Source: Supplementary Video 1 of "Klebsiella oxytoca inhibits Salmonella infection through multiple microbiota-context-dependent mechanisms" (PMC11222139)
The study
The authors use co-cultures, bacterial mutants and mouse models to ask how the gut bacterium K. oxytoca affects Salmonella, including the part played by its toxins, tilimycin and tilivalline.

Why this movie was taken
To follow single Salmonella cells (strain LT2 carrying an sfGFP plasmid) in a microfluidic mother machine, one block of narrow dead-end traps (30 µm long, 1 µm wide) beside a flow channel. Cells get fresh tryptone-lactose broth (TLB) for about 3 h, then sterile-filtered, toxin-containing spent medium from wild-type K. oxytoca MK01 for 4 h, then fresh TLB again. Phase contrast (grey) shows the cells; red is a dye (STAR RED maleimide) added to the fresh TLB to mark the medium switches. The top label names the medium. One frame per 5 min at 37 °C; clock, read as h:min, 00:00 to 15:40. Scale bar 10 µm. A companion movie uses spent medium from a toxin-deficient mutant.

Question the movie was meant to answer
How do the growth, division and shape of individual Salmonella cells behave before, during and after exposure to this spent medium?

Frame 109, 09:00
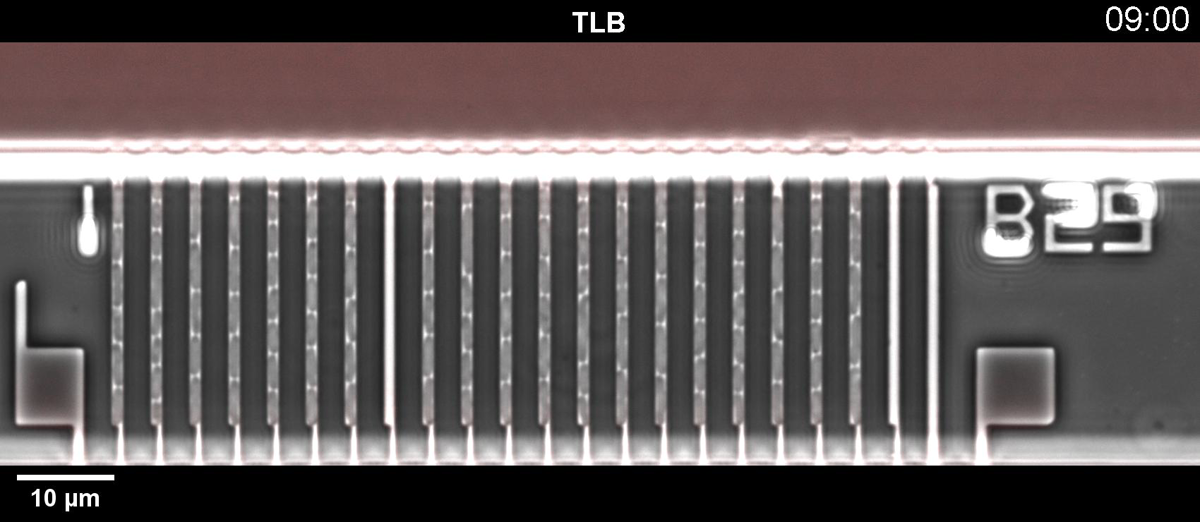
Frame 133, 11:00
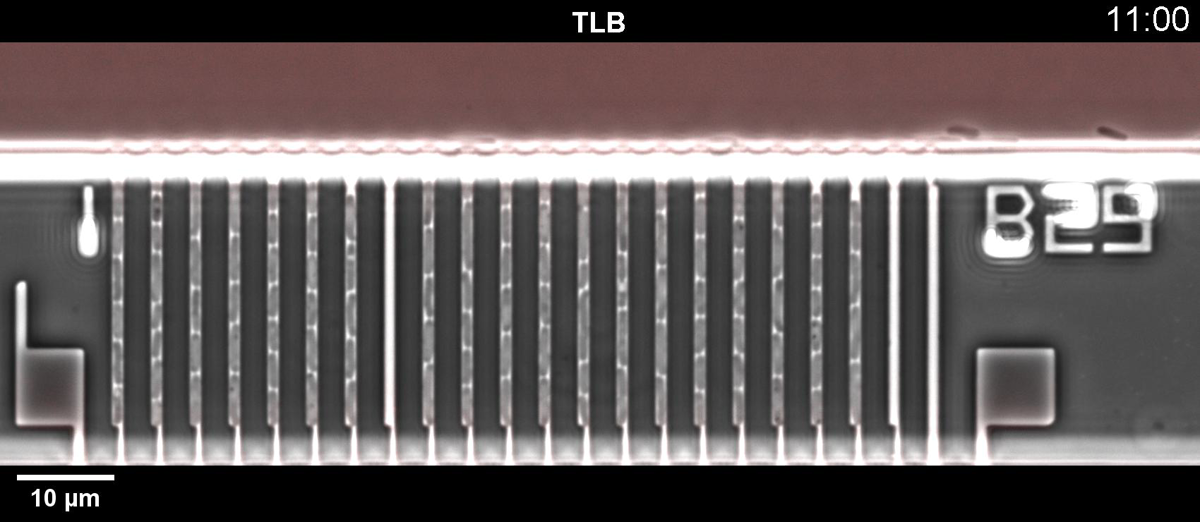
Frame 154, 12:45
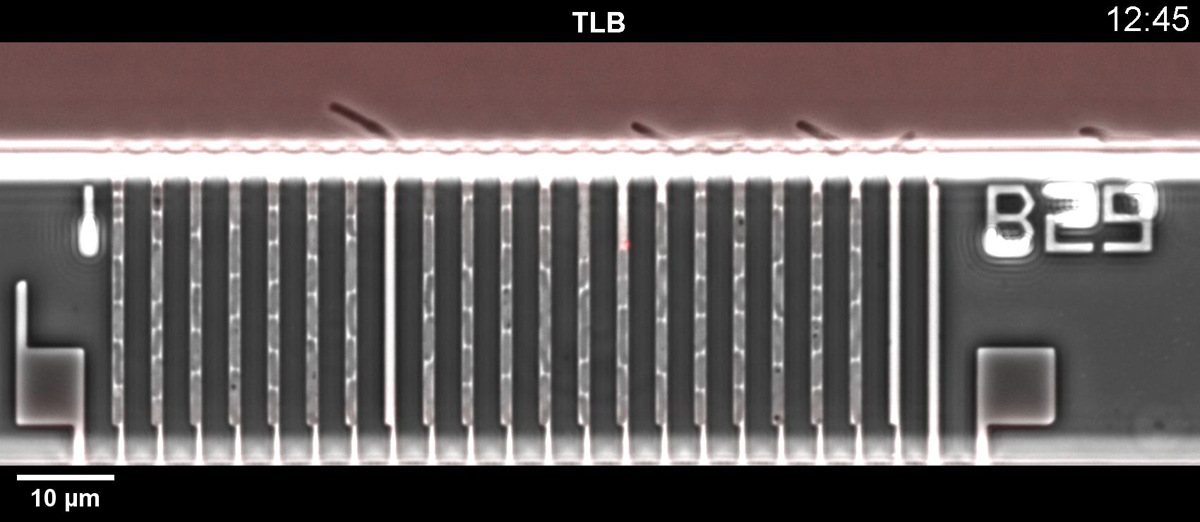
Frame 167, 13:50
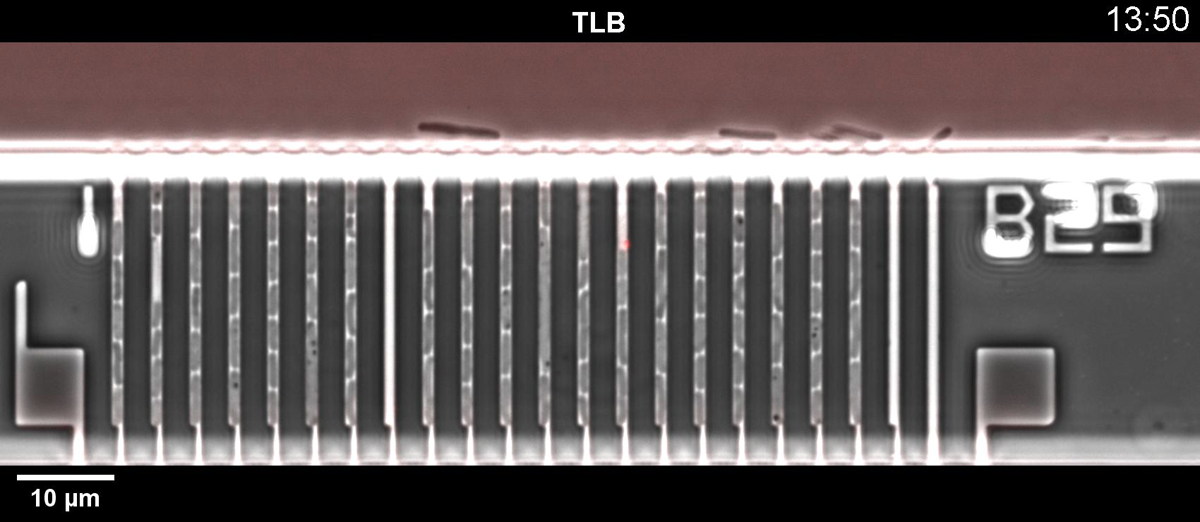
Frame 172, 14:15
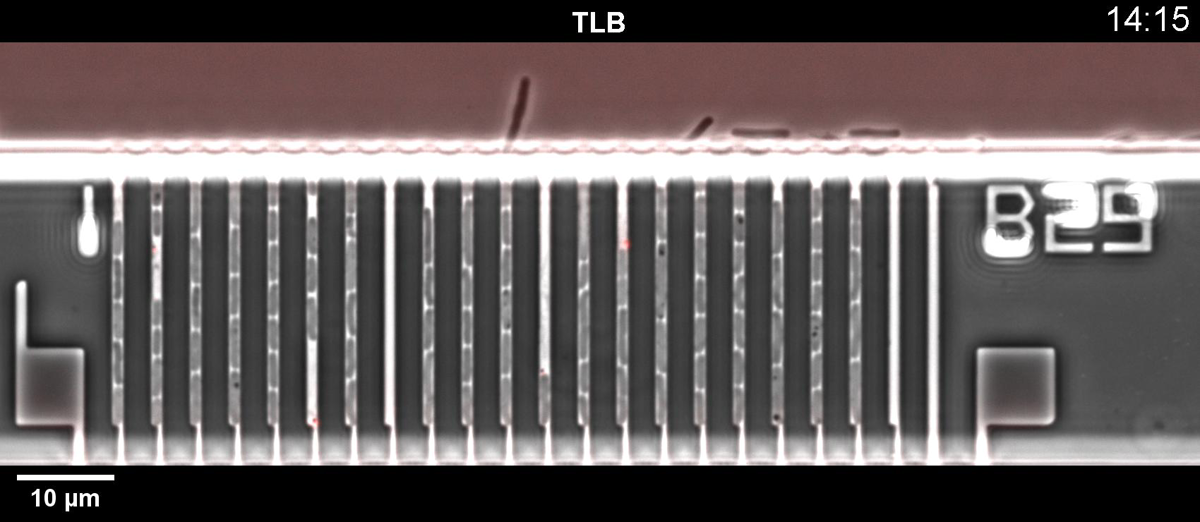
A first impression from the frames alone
The cells that resume growth are the ones that die; the non-growing majority stays intact. Seen: most cells that lysed had first elongated without a junction. Examples are an elongated cell of about 7 µm lost by 11:40, one that grew 4.9 to 6.7 µm (13:50), a mother cell 3 to 11 µm (14:00), a filament of almost 16 µm (14:10), a cell that doubled to about 9 µm (15:20) and one of about 6.6 µm (15:40). Neighbours in the same traps that barely grew mostly stayed phase-dark and intact to the end. Inference: damage made during exposure may become lethal only when the cell restarts biosynthesis or replication. Dormancy would then protect, as in persistence. The sample is small and no damage marker is imaged.

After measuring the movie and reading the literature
After the toxin, trackable cells grew before bursting
In one field of Salmonella dosed with toxin-containing medium, all 6 trackable cells that later burst or leaked had first grown by about a third or more, against 0 of 60 cells that grew less, but 11 of 17 growing cells had not burst by the end and the still cells were never shown to be alive.

Salmonella exposed for four hours to toxin-containing K. oxytoca medium and returned to fresh broth mostly stay still; a minority elongate and some burst. Are the cells that regrow the ones that die?

Several needed tests cannot be run: nothing here measures viability of still cells, DNA damage, prophage or plasmid loss, and there is no second toxin movie. One test came out against early prediction: compared only with cells in the same trap, growth by 11:05 does not significantly foretell lysis (p=0.096); by 13:05 it does (p=0.009).

What is seen is a count. Of 104 cells tracked from 07:00, six burst or became permeable between 13:50 and 15:40, each after growing about 1.35-fold or more. Six of 17 cells that grew at least 1.3-fold were lost, against none of 60 that grew less. Classified beforehand at 13:05, the split is 4 of 11 against 2 of 66. Two further cells burst at the trap mouth with growth that cannot be measured; counted as non-growers they leave 6/17 against 2/62. Length is only partly separated from growth.

The title overstates. Eleven of 17 growers were intact at the end. The still cells are not all undisturbed: nine tracked cells, eight of them barely grown, show sudden cytoplasmic retraction between 08:00 and 11:25 and later refill. One, which had already grown 1.5-fold, grew on, so retraction is not proof of death. Still cells exclude a dye that floods one dying cell, but almost none resumed normal growth. Dormant or dead is unknown, and 'dormancy protects' is unsupported.

In the one control movie (21 traps), cells regrow at full speed without bursting mid-trap, so growth in this ampicillin-containing medium is not lethal by itself. The best inference is that renewed growth turns stored damage into lysis, possibly through prophages, which kill this species after another DNA-damaging drug. Lost ampicillin resistance and sheer length remain open.

The paper lists lysis, arrest and filamentation as separate fates. Its Fig. 3j lysis example, apparently trap 5, visibly lengthens before bursting; Extended Data Figs 4 and 5 add no single-cell fates over time. The nearest paper opened shows that delaying growth after ofloxacin aids E. coli survival. In another, filamenting cells were the survivors. What is left as new is the single-cell order and risk for this toxin medium, in one field: a modest new case of a known kind.

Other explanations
1. Prophage lysis, a specific version of the above; untested. LT2 carries inducible prophages (established knowledge). FOR: Gifsy-1 lysis genes reduce survival of S. Typhimurium 14028 after ciprofloxacin, antirepressor induction strongest in recovery; bursts take one 5-min frame. AGAINST: lysis here 7-9 h after the pulse, against 50-60 min for lambda-type phages. About 30%.

2. Ampicillin (100 µg/ml in all media) kills growing cells that have lost resistance; untested. FOR: beta-lactams kill growing cells only. AGAINST: control cells grow normally in it; filaments grow for hours first. About 15%.

3. Length limit: long filaments burst because long. FOR: no cell under 5.2 µm lysed. AGAINST: at 5.2-7.4 µm, 3/8 growers and 0/8 still cells lysed, a small difference. Untestable above 7.4 µm. About 20% as sole cause.

4. Still cells are already dead or irreversibly arrested and growers are the least damaged. FOR: no recovery, retraction, paling, dark inclusions. AGAINST: dye exclusion; 1 of 9 retracted cells regrew (but it had already grown 1.5x, so it is not a still cell). About 60% for many still cells; compatible with the main explanation and contradicts 'protection'.

5. Imaging artefact: rejected. Bright loss of phase contrast, dye-stained debris, intact neighbours, no such blocks mid-trap in the control.

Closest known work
NEAREST OPENED: PMC13592689. E. coli after ofloxacin: inhibiting growth after treatment raises survival by allowing DNA repair before growth resumes; it cites about 5-fold higher survival in Salmonella in nutrient-poor medium. Same: growth after damage is the dangerous step. Left as new: only the single-cell order and risk (6/17 against 0/60, one field) after tilimycin-containing supernatant. It cites Mok & Brynildsen 2018, PMC6142227 (tried, not available).

PMC6414640 (opened): time-lapse after ofloxacin; survivors filament extensively, then divide. Differs: the filamenters are the survivors, a caution against 'growers die'.

PMC10433948 (opened): Gifsy-1 lysis genes limit S. Typhimurium survival after ciprofloxacin. PMC12626290 (opened): TisB and low ATP limit SOS and prophage induction. Both: other drug, no mother machine.

PMC9613472 (opened): tilimycin as DNA-alkylating bactericidal agent, recA induction; no single-cell fate in the passages read.

PMC8072944 (opened): SOS-on/off, live/dead Salmonella subpopulations by flow cytometry.

PMC6584399 (tried, not available).

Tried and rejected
- Within-trap test at 11:05: p=0.096, against early prediction; p=0.009 at 13:05.
- Stricter growth thresholds: 2 of the 6 lysed cells fall below 1.4x by measured growth.
- Recent 2-h growth as covariate: weaker (p=0.003); in trap 8 spoiled by the mouth halo.
- Length-only account: not excluded above 7.4 µm.
- Two mouth lyses: unmeasurable; counting them as non-growers leaves 6/17 against 2/62.
- Red dye as sign that still cells are leaky: no uptake; raised values in traps 11 (cell 5) and 13 (cell 1) lie beside stained debris.
- Retraction as 'quiet death': not proof, 1 of 9 refilled and grew.
- Texture jumps in trap 11, frames 148-155: movement.
- Junction picks near the trap floor were discarded.
- Seven searches found no paper on this lysis order for tilimycin.

